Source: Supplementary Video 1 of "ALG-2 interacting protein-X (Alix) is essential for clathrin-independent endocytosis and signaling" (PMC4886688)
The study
The authors use mouse embryonic fibroblasts (MEFs) from Alix knock-out mice to test what Alix, a cytoplasmic protein with many binding partners, does in endocytosis. They compare uptake of various cargoes with and without Alix, and film tagged Alix in living cells.

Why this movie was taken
It shows the resting condition, with no cholera toxin added, for comparison with a second video of cells given fluorescent cholera toxin B chain. An Alix knock-out MEF expresses GFP-Alix (green, the only marker described), so the green signal reports where the tagged Alix is; brighter means more of it. Single panel showing part of a cell, by time-lapse spinning disk confocal microscopy. One frame every 2 s for about 1 min (31 frames); the printed clock runs from 00:00 to 01:01, apparently min:s. No scale bar is visible in the first and last frames and no scale is stated.

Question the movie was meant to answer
How is GFP-Alix distributed in an unstimulated living cell, and does that distribution change over about a minute?

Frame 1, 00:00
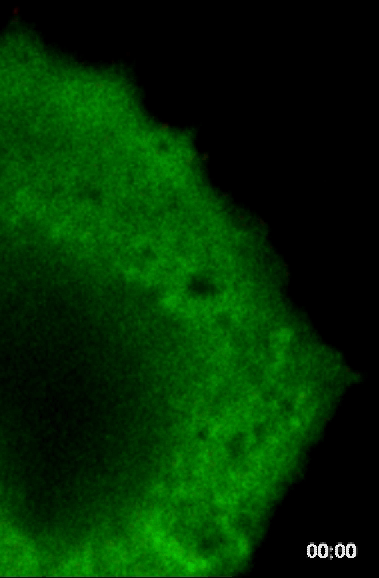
This fibroblast lacks its own Alix and makes GFP-Alix instead, so the signal shows where the reintroduced protein is. Alix is a soluble adaptor: from other work, its Bro1 domain binds the ESCRT-III protein CHMP4, and its proline-rich tail binds endophilins, CIN85 and TSG101, linking it to membrane bending and scission at endosomes and the cell surface. Much of it is thought to sit folded and autoinhibited in the cytosol until partners or membranes recruit it. Without cholera toxin, the movie asks how much Alix is already on membranes, and whether that changes within a minute.

At rest, the cell keeps most GFP-Alix in the cytosol, where it fills the cytoplasm out to the thin, spiky margin. It is largely absent from a big central area, almost certainly the nucleus; at roughly 120 kDa the fusion is too large to pass nuclear pores freely by diffusion. Small dark gaps are probably vacuoles, endosomes or other organelles displacing cytosol, and none has a clear Alix rim. The plasma membrane shows no enriched line, and I see no convincing bright puncta. The brighter patches beside the nucleus and in the lower cytoplasm could be thicker cytoplasm or weak local accumulation; one frame cannot separate these, and a small membrane-bound pool could be hidden under the cytosolic signal.

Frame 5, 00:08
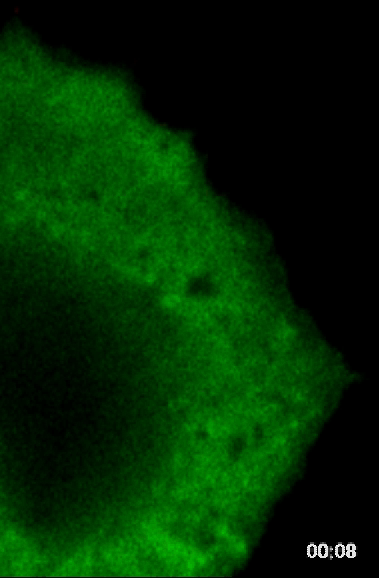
The resting cell keeps GFP-Alix in the cytosol over these eight seconds, with no sign of net recruitment: no new puncta persist, the plasma membrane gains no enriched line, and the nucleus stays dark. The whole signal falls by a few percent, probably through bleaching. The margin mostly holds its outline, but the lower margin is active: its bright patch sharpens into an angled band beside a dark gap by 00:04, and the edge there draws in slightly. That is more like a fold or ruffle reshaping than a steady gain of Alix.

The persistence of the rest is informative. A soluble protein of this size typically diffuses across several micrometres within seconds, so free Alix should not sustain concentration differences this long. The brighter patches in the lower cytoplasm, between the nucleus and the largest gap, and just inside the margin above the pointed tip all remain, so they probably reflect thicker or less organelle-crowded cytoplasm, or else some bound Alix; the movie cannot yet decide which.

The largest gap stays in place, while a smaller one toward the margin becomes more distinct, as expected if organelles shift slightly or move through the focal plane. None acquires a clear Alix rim, so these compartments are excluding cytosol rather than visibly recruiting the adaptor.

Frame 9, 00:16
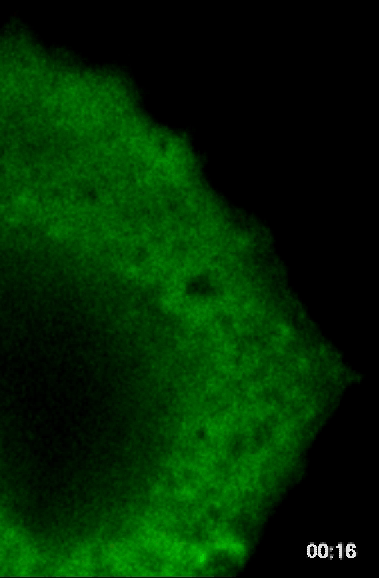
The resting cell still holds GFP-Alix mainly in the cytosol, with small rearrangements inside that pool. In the lower cytoplasm, the third gap, nearest the margin, shifts slightly outward, as expected of a vesicle drifting through the cytosol. The gap nearest the nucleus and its larger neighbour keep about the same contrast, apart from a slight dimming of the neighbour at 00:16, and the largest gap stays put. None gains a clear Alix rim.

The lower margin changes most. Its angled band rounds into a short arch over a dark gap between 00:12 and 00:16, without becoming brighter relative to its surroundings. Redistribution without gain fits a ruffle or fold there, or cytosol squeezed around an organelle, better than recruitment, though without a membrane or volume marker binding cannot be excluded.

The small patch beside the largest gap and the one just inside the margin above the pointed tip both persist, so neither is a passing fluctuation. Meanwhile the cytoplasm just inside the margin, between the pointed tip and the lower margin, starts to dim, by nearly a tenth relative to deeper cytoplasm. The edge itself stays in place, so this part of the cell is probably thinning.

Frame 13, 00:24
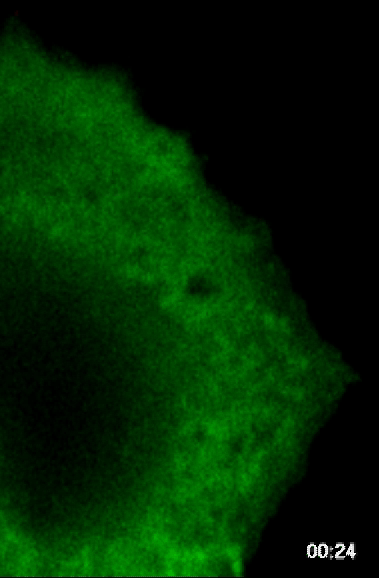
The resting cell keeps GFP-Alix mostly in its cytosol, but that cytosol is thinning near the margin. Between the pointed tip and the lower margin, the zone just inside the edge loses a further tenth or so of its signal relative to deeper cytoplasm while the edge barely moves. A local flattening of the cell would do this without any change in Alix binding; a tilt or shift in focus could contribute.

A small spot just inside the pointed tip stands out from 00:18 and is still there at 00:24, reaching about half again the brightness of its surroundings. Lasting several frames, it could be Alix on a small membrane, a fold, or cytosol packed between organelles. Higher up, the patch inside the margin weakens while a spot slightly deeper brightens, as if thick cytoplasm were drawing inward.

At the lower margin the arch first rises higher over its dark gap, then straightens within about six seconds into a short streak along the cell edge as the gap largely disappears. A band that reshapes together with the edge fits a ruffle or fold, probably actin-driven. The gaps in the lower cytoplasm persist without a clear Alix rim.

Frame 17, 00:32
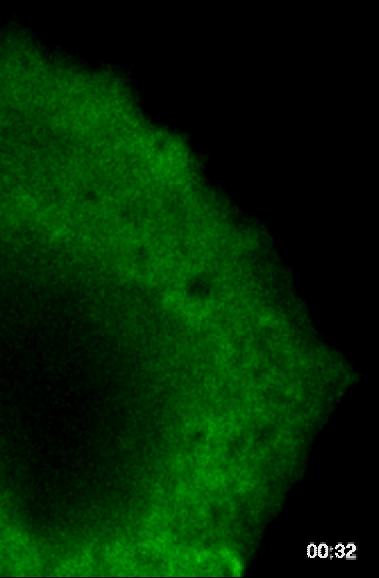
The resting cell still holds most GFP-Alix in its cytosol, and the small spot just inside the pointed tip ends here: it peaks at 00:26, is still visible at 00:28 and merges into its surroundings by 00:30. It lasted at least ten seconds, long enough to be a real structure, such as a small Alix-bearing membrane, a fold or a pocket of cytosol. A second compact spot, between the largest gap and the margin, is bright from 00:26 and persists.

In the lower cytoplasm, the third gap deepens by 00:28 and stays distinct, while the gap nearest the nucleus and its larger neighbour change little. None forms a clear rim, as expected of vesicles displacing cytosol. The largest gap stays in place but becomes narrower and rounder, losing about a quarter of its length, so it is probably a pliable vacuole or endosome, or one turning in the optical section.

At the lower margin, the streak curls back into a hook by 00:32, so this edge is reshaping back and forth. That supports a ruffle or fold more than steady Alix accumulation, though binding to it remains possible. The patch beside the largest gap persists, still compatible with thicker cytoplasm or a small bound pool.

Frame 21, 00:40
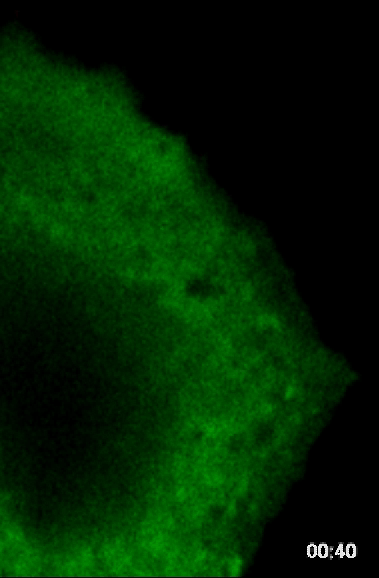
The resting cell keeps most GFP-Alix in the cytosol, but a second small focus now builds inside the pointed margin, a short distance from the one that faded there. It is faint at 00:32, distinct by 00:36 and brightest at 00:40, when it is slightly elongated and about half again as bright as its surroundings. Because it persists and strengthens while nearby cytosol does not, it is a candidate for local Alix recruitment, perhaps to an endosome or endocytic site through its membrane-bending partners. A small fold, or cytosol squeezed between organelles, could look the same, and with no membrane or cargo marker its identity stays open.

The cell edge above the pointed tip begins to push outward, leaving a dim strip of thin cytoplasm outside the brighter zone. This looks like a flat lamella spreading with little room for cytosol.

The third gap remains the darkest in the lower cytoplasm, and the largest gap lengthens toward the margin by 00:40, as if its vacuole were deforming or a neighbour had come alongside. Neither acquires a clear Alix rim. At the lower margin, the hook collapses by 00:34 into a short bright stub, again suggesting a mobile fold.

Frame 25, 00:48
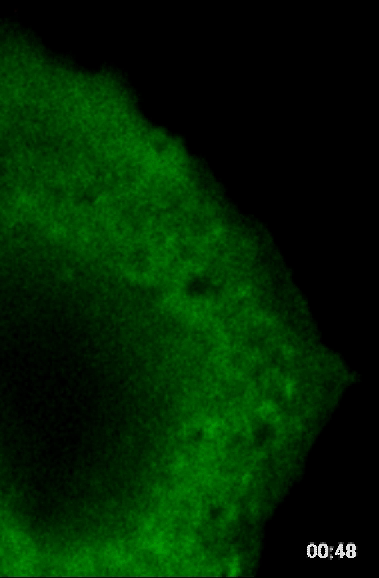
The resting cell still holds most of its GFP-Alix in the cytosol, but the focus inside the pointed margin outlasts the interval. It softens between 00:42 and 00:46, then sharpens into an elongated spot at 00:48, in nearly the same place. That persistence favours a local structure over noise. Its uneven brightness could reflect movement through the optical section, so it does not demonstrate Alix binding and release.

A second patch strengthens beside the third gap by 00:46–00:48. It covers only one side, so it could be a small Alix-bearing membrane next to a vesicle or cytosol packed between organelles. Meanwhile, a brighter patch between the largest gap and the margin fades, and small gaps appear around it, suggesting organelles are redistributing the cytosol locally.

The largest gap keeps its shallow extension without a clear Alix rim. At the lower margin, the cell edge starts to advance, moving out by about a quarter of the largest gap's length, and a dim strip opens outside the bright stub. The cell is probably extending a thin lamella there, leaving the fold behind inside it; thin cytoplasm carries less Alix signal without any loss of binding.

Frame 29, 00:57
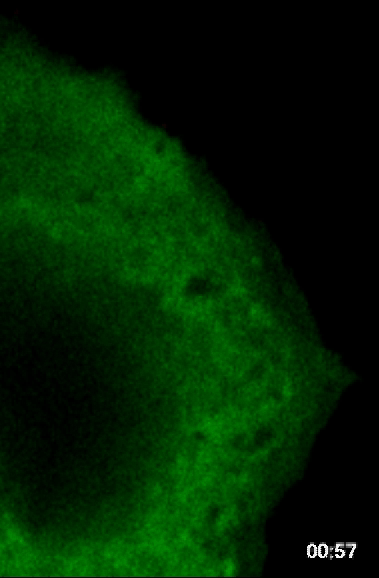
The resting cell still keeps GFP-Alix mostly cytosolic while its small local pools turn over. The focus inside the pointed margin is compact and bright through 00:52, then dims by 00:55 and is weaker at 00:57. The patch beside the third gap shrinks to a small, bright spot at 00:55 and blends into its surroundings two seconds later. Over the same seconds another spot, between the largest gap and the margin, gains contrast. Alix could be leaving some small membranes and joining another, but structures moving through the optical section or folds relaxing would look the same. The surrounding cytosol does not brighten detectably, though so small a release would be invisible.

The third gap lies beside a fainter gap on its nuclear side by 00:57, with signal between and below them. That probably marks cytosol squeezed between vesicles, since neither has a continuous Alix rim. The largest gap keeps its extended shape.

The edge at the lower margin continues to advance, widening the dim lamella outside the stub. The plasma membrane remains unenriched even along this newly extended edge, so protrusion here does not visibly draw Alix to the membrane.

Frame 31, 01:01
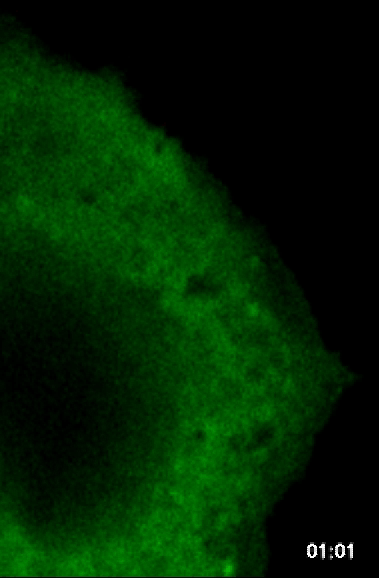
The resting cell ends the minute with GFP-Alix still mainly cytosolic, excluded from the nucleus and not enriched along the plasma membrane. The focus inside the pointed margin has now blended into the cytosol, so it was transient, whether it was Alix on a small membrane or a structure crossing the optical section. The spot between the largest gap and the margin becomes compact at 00:59, about half again as bright as its surroundings, and is still there at 01:01; the movie ends too soon to show how long it lasts.

Organelles keep shifting: a gap in the lower cytoplasm near the margin fades by 01:01. The largest and third gaps persist without a clear Alix rim. The stub at the lower margin brightens, probably as its fold reshapes, while the thin lamella outside it keeps spreading.

Over this minute the unstimulated cell shows no sustained, cell-wide recruitment of Alix to membranes. Its whole signal falls by about a fifth, probably through bleaching, and the zone inside the edge between the pointed tip and the lower margin dims by another third relative to deeper cytoplasm, probably because the cell flattens there. That gives a baseline for the toxin movie, although a small or rapidly exchanging membrane pool could remain hidden.

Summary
This Alix knock-out fibroblast carries GFP-Alix as a mainly cytosolic pool. From other work, Alix is an adaptor that joins ESCRT-III and membrane-bending proteins when recruited to membranes; an internal interaction holds it inactive until partners such as calcium-bound ALG-2 relieve it [PMC4860835]. From 00:00 to 01:01 the protein fills the cytoplasm, stays largely out of the presumed nucleus and forms no enriched line along the plasma membrane. Dark gaps, probably vacuoles or endosomes, displace it. The largest gap stays in place while changing shape, the third gap deepens, and none acquires a clear Alix rim.

Local changes are brief. At the lower margin, an angled band (00:04) becomes an arch by 00:16, a streak by 00:24, a hook at 00:32 and then a stub, probably a moving fold. One spot inside the pointed tip lasts from about 00:14 to 00:28. A second focus nearby builds from 00:32, persists through 00:52 and is gone by 00:59. A patch beside the third gap strengthens around 00:46–00:50, tightens at 00:55 and fades by 00:57. Another spot builds from about 00:50 to 00:59. These could be Alix-bearing membranes, folds or squeezed cytosol.

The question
In this unstimulated cell, GFP-Alix is distributed mainly through the cytosol, and it is not recruited to membranes on a large scale within a minute. The frames at 00:00, 00:32 and 01:01 share the same pattern: filled cytoplasm, a dark nucleus and no enriched cell edge. The pattern is not wholly static. The total signal falls by about a fifth, probably bleaching, and the zone just inside the edge between the pointed tip and the lower margin loses a further third relative to deeper cytoplasm, mostly between 00:08 and 00:32, while the upper margin does not. Thinning of the cell there explains this most simply; a focus or tilt change could contribute.

The movie answers the question clearly for the large-scale distribution, but only partly for membrane-bound Alix. One optical section, with no membrane marker, could hide a small or rapidly exchanging pool. It shows part of one cell. The companion toxin movie appears to show the same cell later, with the same outline and pointed tip, so it is a matched comparison but still a single cell.

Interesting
1. Two foci inside the pointed tip each last roughly 15–25 seconds and reach about half again the brightness of their surroundings. They could mean brief Alix recruitment to an endosome or endocytic site, so small foci alone would not prove a toxin response. Confidence is low to moderate, because they arise where the cytoplasm is thinning. Co-imaging a membrane dye, endophilin or CHMP4, with free fluorescent protein as a volume control, would test it.

2. The cell edge remodels unevenly. The upper margin draws in by about a third of the largest gap's length and its spikes smooth out, while from about 00:34 a thin, dim strip extends above the pointed tip and, from about 00:42, outside the lower margin, where it advances by more than half that length. It probably reflects lamellar spreading; confidence is moderate to high for the lower margin. In the companion movie, cholera toxin labels membrane spikes along the upper margin that hold little Alix, so the smoothing may be loss of cytosol from spikes rather than loss of membrane. An actin marker, three-dimensional imaging and Arp2/3 inhibition would test this.

3. The largest gap keeps its place but shortens and rounds up around 00:32–00:34, then lengthens by 00:40 and stays extended. A gap is still seen at that place in the companion movie. It could be a tethered, deformable vacuole, or one touched by a neighbour. I am fairly sure of the shape change but not the mechanism. Rab5, Rab7 or LAMP1 markers and a fluid-phase tracer would identify it, and untransfected knock-out cells would show whether GFP-Alix matters.

